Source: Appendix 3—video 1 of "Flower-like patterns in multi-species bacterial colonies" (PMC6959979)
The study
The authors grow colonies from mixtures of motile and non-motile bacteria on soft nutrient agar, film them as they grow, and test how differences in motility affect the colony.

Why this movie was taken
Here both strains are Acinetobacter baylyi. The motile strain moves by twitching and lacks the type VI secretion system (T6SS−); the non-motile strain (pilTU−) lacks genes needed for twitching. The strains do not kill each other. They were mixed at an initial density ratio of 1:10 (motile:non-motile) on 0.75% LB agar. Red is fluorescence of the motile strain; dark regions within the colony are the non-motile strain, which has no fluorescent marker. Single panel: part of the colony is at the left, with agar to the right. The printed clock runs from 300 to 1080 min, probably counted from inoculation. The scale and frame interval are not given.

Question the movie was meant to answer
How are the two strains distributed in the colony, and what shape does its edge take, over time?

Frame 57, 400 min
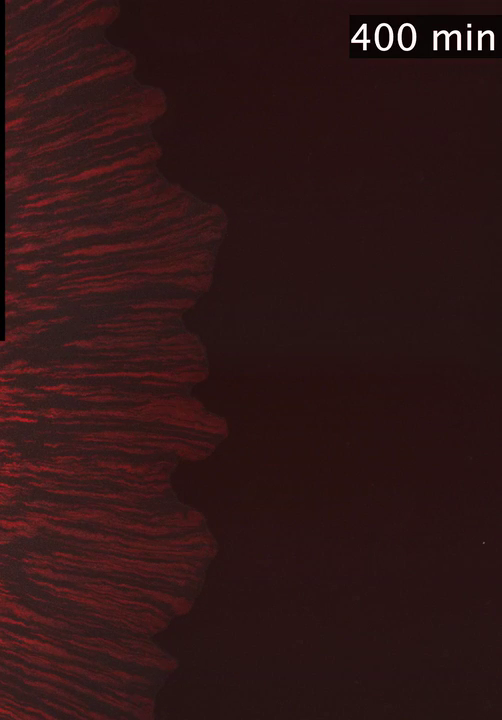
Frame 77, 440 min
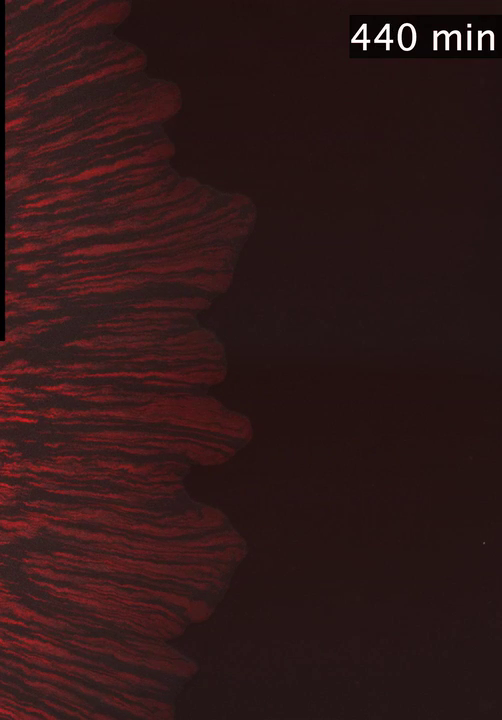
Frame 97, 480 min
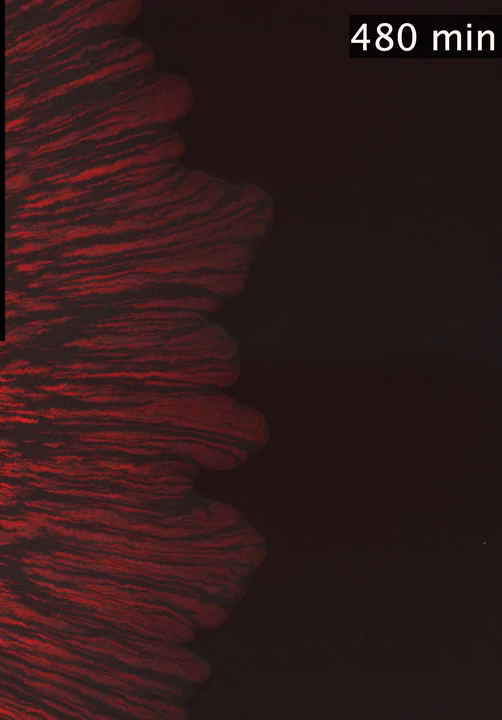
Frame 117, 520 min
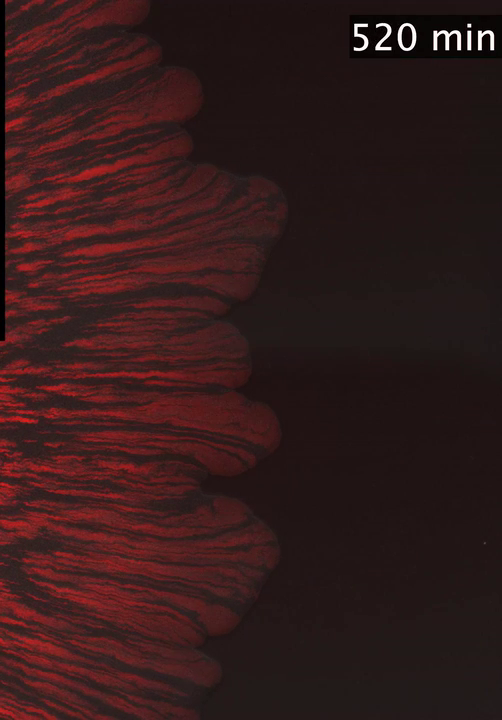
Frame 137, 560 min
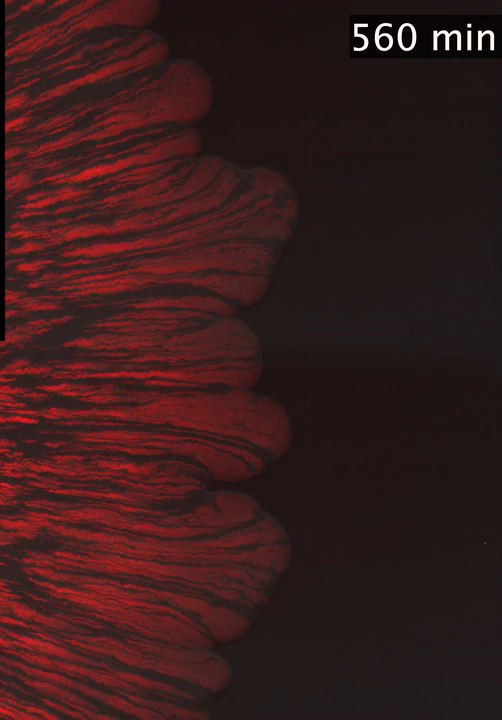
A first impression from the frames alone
A lane containing many motile streaks stalls behind a hook-shaped non-motile cap and is buried. Seen: motile streaks run to the base of the slowest notch throughout. By about 560–640 min dark strands from both sides curve round and meet at the base as a hook, and the pocket behind them stops moving and is overgrown. Inference: for local advance, where pilTU− cells sit may matter more than how many motile cells lie behind them. Cells carried to a stagnating edge could collect as a thin cap that twitching cells cannot push through, so the cap slows the edge and a slower edge gathers more cap. This would let non-motile cells trap motile kin without any killing. Starvation between the flanking lobes is the main rival explanation.

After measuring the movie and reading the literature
Lagging notch sealed over by faster colony lobes
In one notch of one colony mixing twitching and non-moving Acinetobacter, a slow stretch of edge holding many motile cells falls behind, is closed over by the faster lobes beside it and stays as a pocket outlined by non-motile strands, much like the folding the source paper already describes and models.

What could not be shown comes first. The cause of the lag is untested: my test of edge composition against advance failed its positive control on Video 1, the pilTU- strain is unlabelled, and no other movie shows this pair. Everything below rests on 1 notch of 1 followed in detail.

The colony mixes twitching A. baylyi (red) and non-twitching pilTU- cells (dark). A dent between a narrow upper lobe and a broad lower lobe becomes the deepest notch and is sealed at about 600-620 min. A pocket outlined by dark strands remains. The picture the first reader described is real, and precedes the display jump at frame 200.

The details narrow its meaning. The notch did not simply stop: from 340 to 580 min it moved 75 px while the upper lobe moved 130 px, and the lobes slowed too. It was already slower in the first 20 min, as a shallow dent. By 520-560 min everything behind the front had frozen, so a motionless pocket is nothing special.

A cap before the slowing is neither shown nor excluded. Along the middle of the notch, red comes within 1.5-3.5 px of the edge, and the hook joins in front only when the lobes meet. But this gap exceeds that at the lower lobe tip at 9 of 11 times and the upper at 11 of 11, and the rim is dimmer than at the lower lobe at 10 of 11 times. A rim poorer in motile cells is therefore likely; a sealing layer cannot be resolved.

The best reading is the source paper's own: lagging regions concentrate the non-motile strain, slow further and are folded in by faster sides. Video 2 shows E. coli folds closing over red tongues, by eye, and Figure 2 supplement 1 shows red streaks behind merged bands. Appendix 3 extends the pattern to this pair. Killing was already shown to be unnecessary.

Several measurements went against this or gave no support. Edge red did not predict advance at 300-380 min, and at 460-540 min the sign was opposite (r -0.55). Video 6 roughness also came out opposite to expectation, though the fit was poor. Starvation between lobes remains a likely contributor; it is weaker as main cause because the lag precedes the narrow notch and the paper reports no pattern in single-strain colonies.

What is left as new beyond the nearest paper is that motile cells themselves are enclosed: a small corollary, seen once. Labelling both strains at cell resolution across many notches would settle whether a cap precedes the lag.

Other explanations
1. A thin continuous pilTU- cap forms first and is itself the barrier (first reader's version; close to the paper's resistive rim): about 15%. For: wider edge gap at 9 of 11 times against the lower tip and 11 of 11 against the upper, dimmer rim. Against: the excess gap is only about 1-4 px, red reaches nearly to the edge while the notch is already slow, and the dark strands join in front only at sealing.
2. Starvation or geometric shielding between flanking lobes as main cause: about 10% (likely as a contributor). For: all speeds fall with time; lag predicts lag. Against: the notch is already slower at 300-320 min, as a shallow dent; the paper says single-strain colonies in the same conditions lack patterns. By eye the A. baylyi-only side of Video 6 is smooth, but my roughness measurement went the other way (4.43 px there vs 1.47 px in the mixed sector; flawed, see tried_and_rejected). Nutrient was not measured.
3. Ordinary collision of two lobes, strain identity irrelevant: about 7%. The movie alone cannot exclude it.
4. Display or fluorescence artefact: about 3%. The hook is visible before the frame-200 jump and before red saturates.

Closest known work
PMC6959979 (source, opened): nearest. Same movie, same feedback, folding and collision. Left as new: only that motile cells, not just non-motile branches, are enclosed, seen in 1 notch.
PMC5610331 (opened at passages): slow-growing non-piliated Neisseria gonorrhoeae are pushed along and surf at the front of piliated cells; same idea of pilus-deficient cells held at the edge, but through adhesion differences and, in the passages read, no notch burial.
PMC6299137 (abstract only): motile/passive Serratia interfaces; passive domains made by UV, which erode.
PMC9429929 and PMC12376047 (abstracts only): co-spreading or hitchhiking; no buried pocket mentioned.
PMC6682164 (abstract only): Proteus strain excluded from the swarm edge without lethal attack, by self-recognition.

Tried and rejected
Whole-contour correlation of normal speed with edge red: -0.29 to 0.27, inconsistent, with mask noise. Radial version with a circular-shift null: reported above, for and against. Positive control on Video 1, three attempts: a check gave no edge (nan); a check gave -0.46 and -0.53 in two windows but +0.33 in another, with the edge capped by the search limit, so invalid; a check gave 0.00 to 0.31 in 8 windows, the wrong sign, with unstable segmentation (areas not monotonic). The test is therefore unvalidated. Video 6 roughness: 4.43 px for the A. baylyi-only sector vs 1.47 px for the mixed sector, opposite to what is visible and against my reading; it used a guessed centre, a fixed threshold and unequal spans on an offset disc, so it is not trusted either way. Notch edge at 420 min and late masks dropped as mask errors. No tool calls remained to rerun these.

